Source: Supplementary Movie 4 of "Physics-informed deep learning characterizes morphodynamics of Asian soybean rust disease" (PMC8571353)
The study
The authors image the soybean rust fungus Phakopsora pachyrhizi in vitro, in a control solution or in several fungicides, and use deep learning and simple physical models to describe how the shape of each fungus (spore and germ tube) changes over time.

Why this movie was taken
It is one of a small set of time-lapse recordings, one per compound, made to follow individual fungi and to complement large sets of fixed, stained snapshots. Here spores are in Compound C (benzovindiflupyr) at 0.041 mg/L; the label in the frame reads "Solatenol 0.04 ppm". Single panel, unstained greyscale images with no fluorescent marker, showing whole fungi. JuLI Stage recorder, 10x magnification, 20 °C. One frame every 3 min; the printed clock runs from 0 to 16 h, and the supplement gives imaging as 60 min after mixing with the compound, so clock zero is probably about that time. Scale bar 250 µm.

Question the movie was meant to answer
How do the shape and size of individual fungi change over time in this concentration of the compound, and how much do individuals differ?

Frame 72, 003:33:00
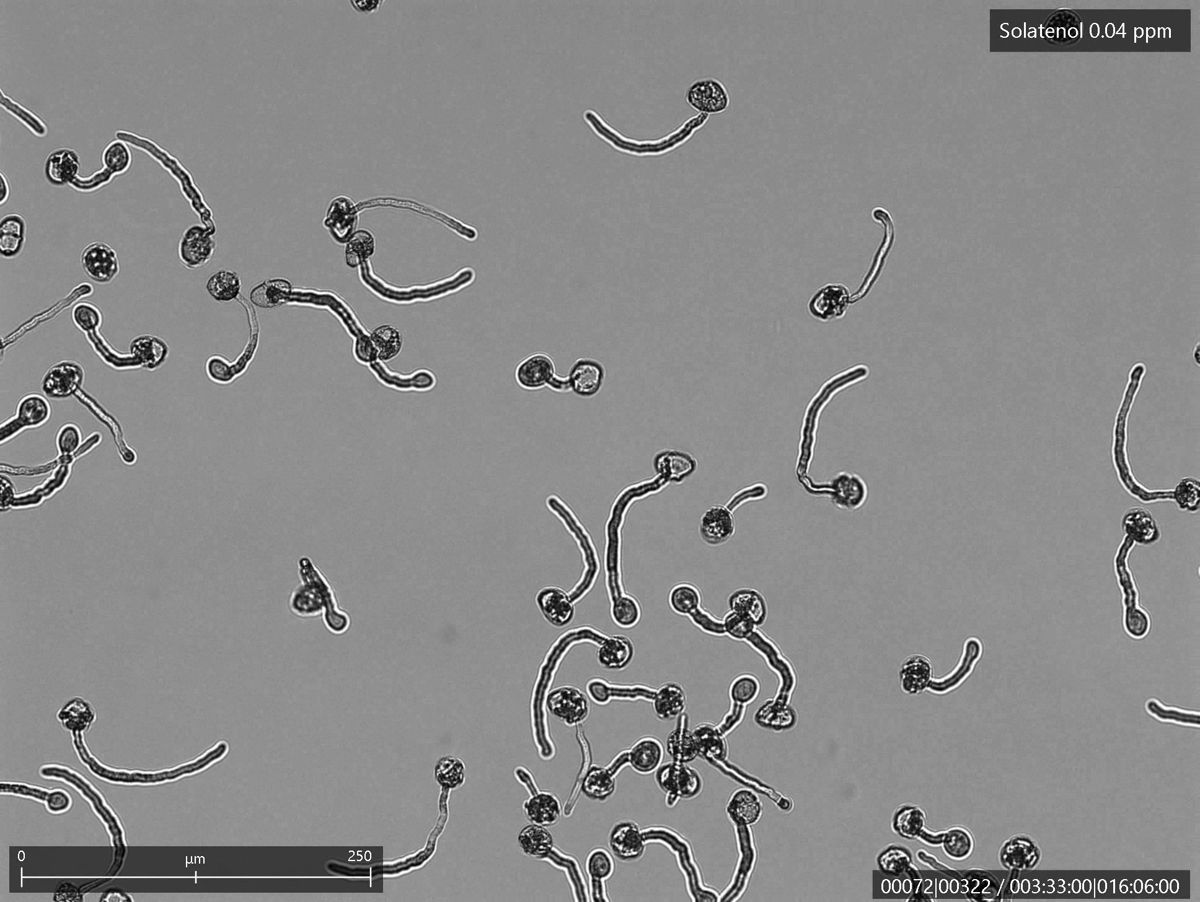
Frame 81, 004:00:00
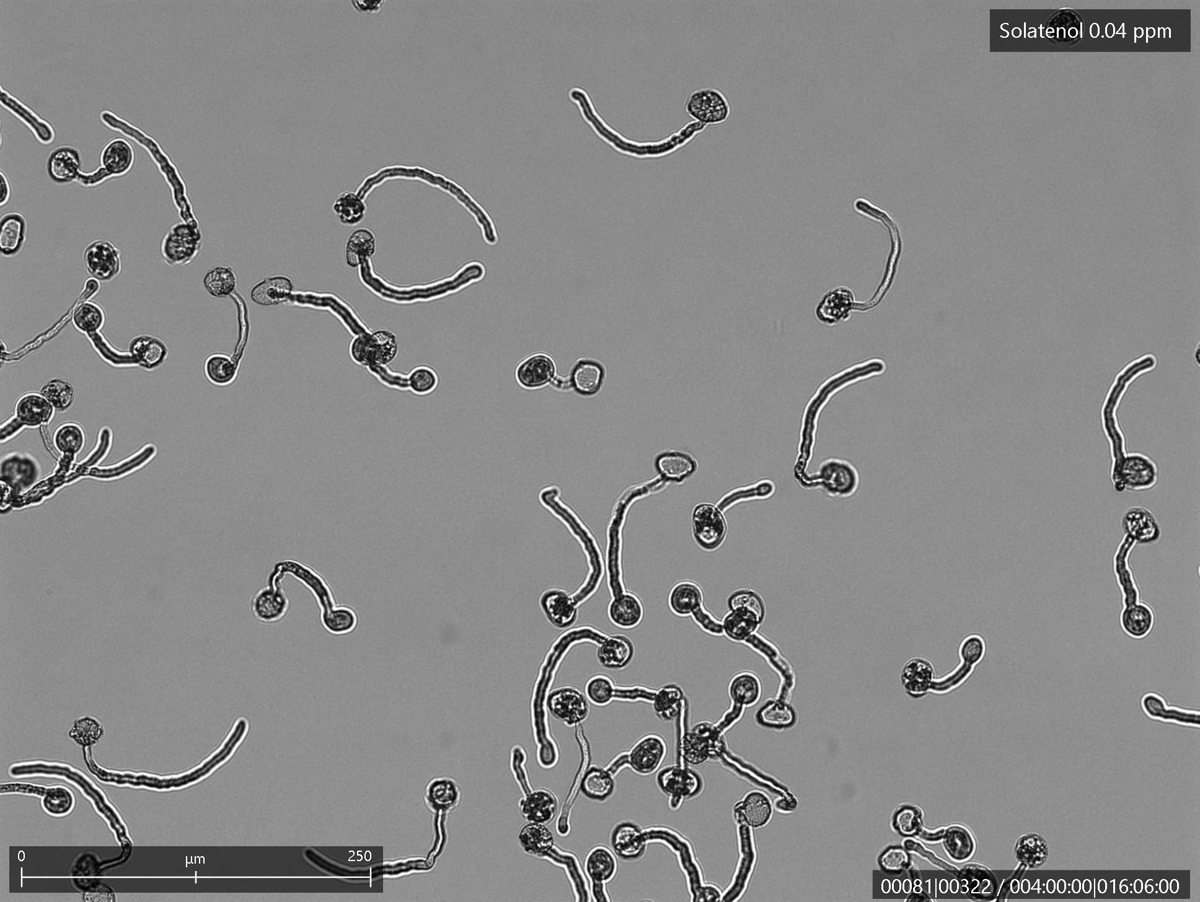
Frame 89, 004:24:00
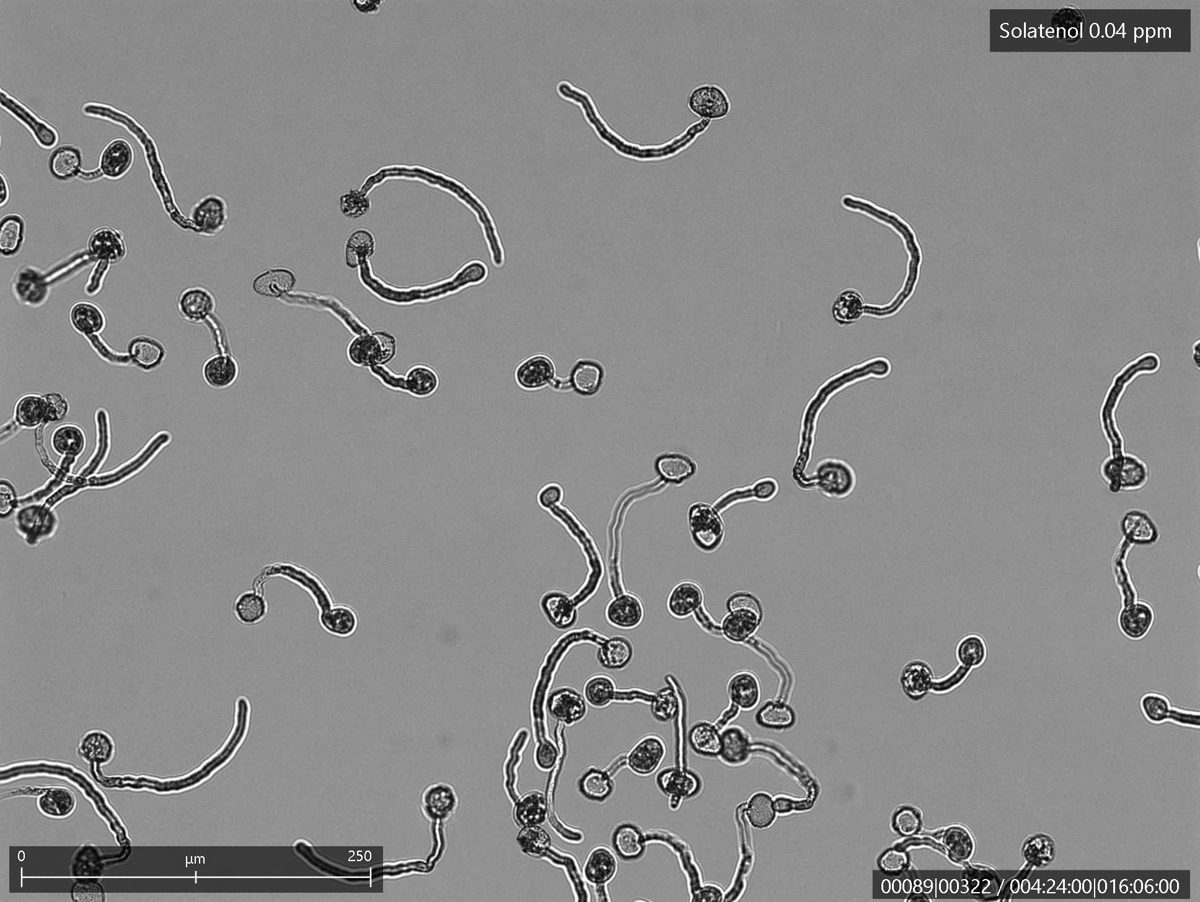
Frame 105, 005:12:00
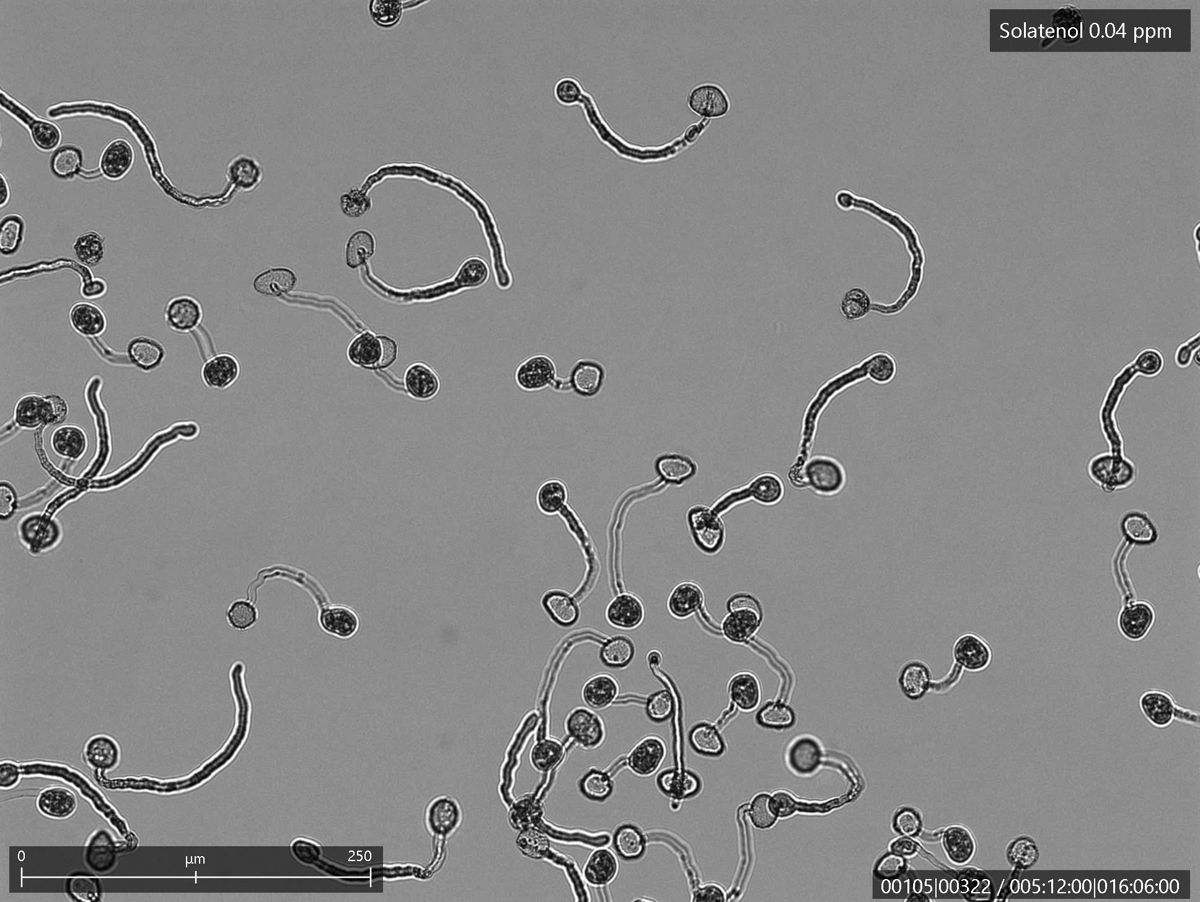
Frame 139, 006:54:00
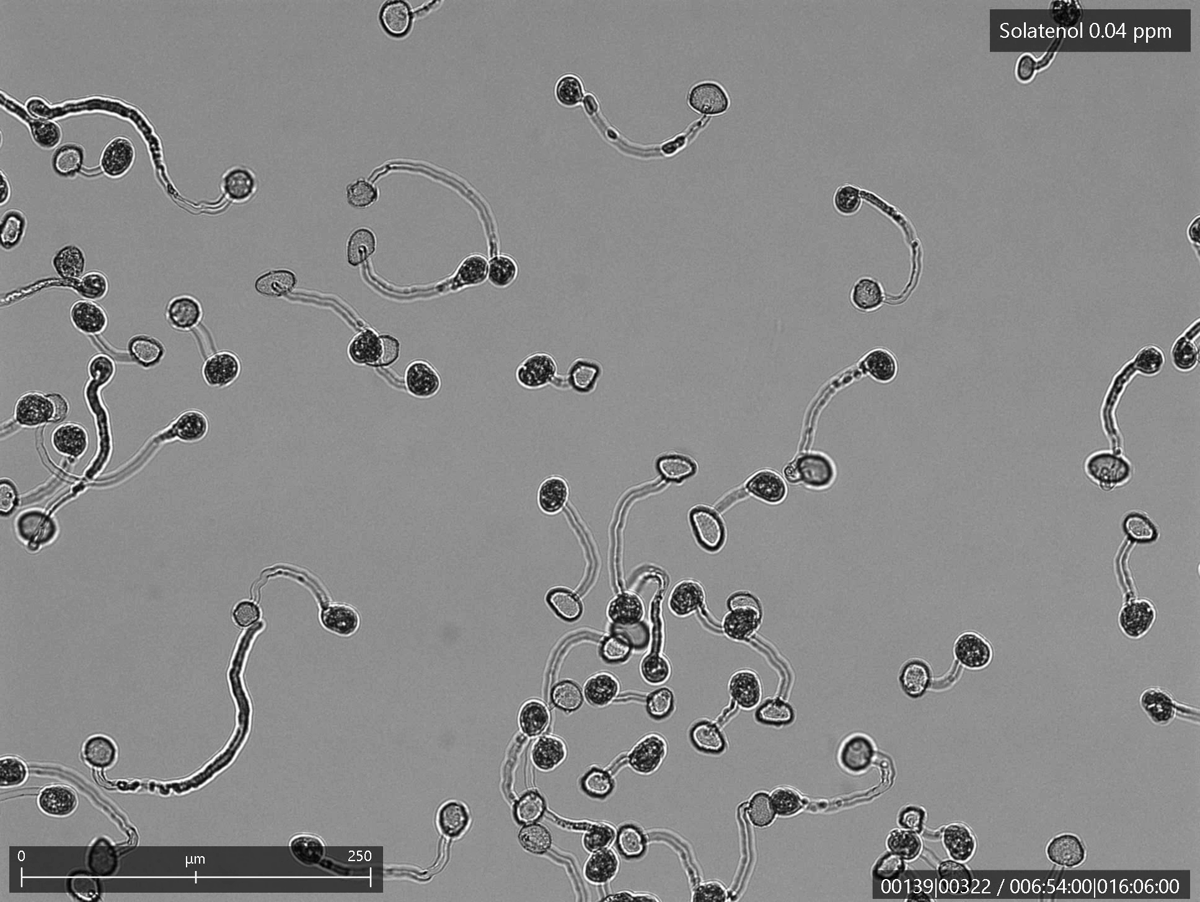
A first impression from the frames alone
Tubes from two adjacent spores close into a ring and form touching appressoria. Seen: the lower tube curves to its end point and swells first. The upper tube arcs round the other way, and by about frames 110-119 its tip arrives beside that swelling and swells against it. The pair stays in contact to the end. Established: germ tube fusion has been reported in this species, and contact can trigger appressoria in rusts. Inference: the second tip may have been guided to the neighbour, or contact with the first appressorium may have triggered its switch. Passive arc growth and chance could also give one such meeting.

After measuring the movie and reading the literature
Two rust tubes meet, probably by chance
Two germ tubes from neighbouring rust spores end with their swollen infection pads touching, but in this one pair the second tip passed the first and was already swelling before visible contact, and touching pairs were not detectably more common than a rough chance model gives.

First, what is missing. A test for a short-range cue needs a count of tips that pass a neighbour and keep growing; that was not done. Guidance and fusion need experiments that a movie cannot supply. All timing below comes from one pair.

What is seen: two soybean rust spores about 39 µm apart send out germ tubes that bow in opposite directions and end with their appressoria side by side. The lower tube swells from about frames 74-83, the upper later, and they look in contact from about frame 117-121 to the end.

The details change the story. The upper tube was out of focus until about frame 75; at frames 76-83 spore and tube shifted and came into focus, so part of the ring is passive. Then the tip grew past its neighbour: the angle between its path and the first appressorium rose from 63° to about 122°. Its lean stayed to the far side but wavered between 4° and 28° in two registrations, so small turns toward the neighbour are possible and no sustained one is seen. Swelling began at frame 104, with the outlines about 6.5 µm apart. Visible contact followed as the second tip swelled. A boundary persists to the last frame, though no wall stain was used.

Was the slowing a response? Two of two usable tubes with free tips slowed and swelled similarly: 0.27 µm/min for the target in the last 18 min before swelling, 0.19 and 0.32 for the others. At 18-54 min before, the target was slightly slower than both, which leaves some room for a short-range cue.

Are meetings too frequent? Turning each fungus at random about its spore gave 1.65 pairs under 20 µm against 2 among 33 appressoria; in DMSO 0.61 against 1 among 17. The test is rough: pairings were read by hand, edge cases were left out and only about five or more pairs here would have stood out. This pair alone had a 2.3% chance, but it was chosen because it touched. The similar DMSO pair shows that the fungicide is not required.

All four main figures, Supplementary Fig. 4 and passages of the text, supplement and peer review file show single fungi and no encounters. The nearest opened paper describes homing and fusion over about 8 µm in Fusarium; neither is seen here.

Verdict: the contact is real. Guidance and contact triggering are not supported. Chance meeting is the best reading, at about 75%, and it is inferred.

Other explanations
Short-range diffusible cue that stopped the tip, about 12%. For: the tip stopped within about 7 µm of a maturing appressorium and was slightly slower than 2 of 2 controls at 18-54 min before swelling. Against: the run-up is otherwise alike, and many appressoria form with no neighbour. Not excluded.

Guidance toward the neighbour, about 5%. For: the pair meets; small unsteady heading changes. Against: every measured heading leaned away and the tip went past; contact count not above chance.

Contact triggering the second switch, about 4%. For: it switched beside the neighbour. Against: swelling preceded visible contact. An invisible sheath cannot be ruled out.

Cell fusion, about 1%. Against: a boundary stays visible to frame 321. No wall stain.

Passive repositioning: real at frames 76-83, but the tip went on growing afterwards. Other causes about 3%.

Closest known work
Nearest opened: PMC5937734, conidial anastomosis tubes in Fusarium oxysporum that home over up to about 8 µm (15 µm cited for Neurospora) and fuse. Same: two germlings meeting at short range. Differs: here no sustained turn and no visible fusion, and the tips become appressoria.

PMC8571353 (source, opened): same movies; curved single tubes, no encounters.

PMC12774594 (opened): P. pachyrhizi genetics; no evidence of sexual or parasexual recombination in its data, but cites somatic hyphal fusion in the species. No tubes shown meeting.

PMC8306183, PMC3271119, PMC8139932, PMC12401661: search openings only.

Left as new: at most a description of one rust pair whose appressoria end in contact. No matching report was found in eight open-access searches, a limited search.

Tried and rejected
Guidance: heading and bearing tracking found no sustained turn, with small changes both ways. Contact trigger: width and gap put swelling before visible contact. Excess of contacts: random rotation at five distances in two movies, none found, low power. The first null missed four appressoria and was redone. Tracking of tube A_64 is unusable throughout (width 26-32 px before the switch at frame 124), and the target failed; a check repeated it. After frame 115 the outlines merge. A check used a wrong crop. Not run: a count of tips that pass a neighbour and keep growing, contact counts in Compounds A, B and X, a simulation with the authors' curvature model.

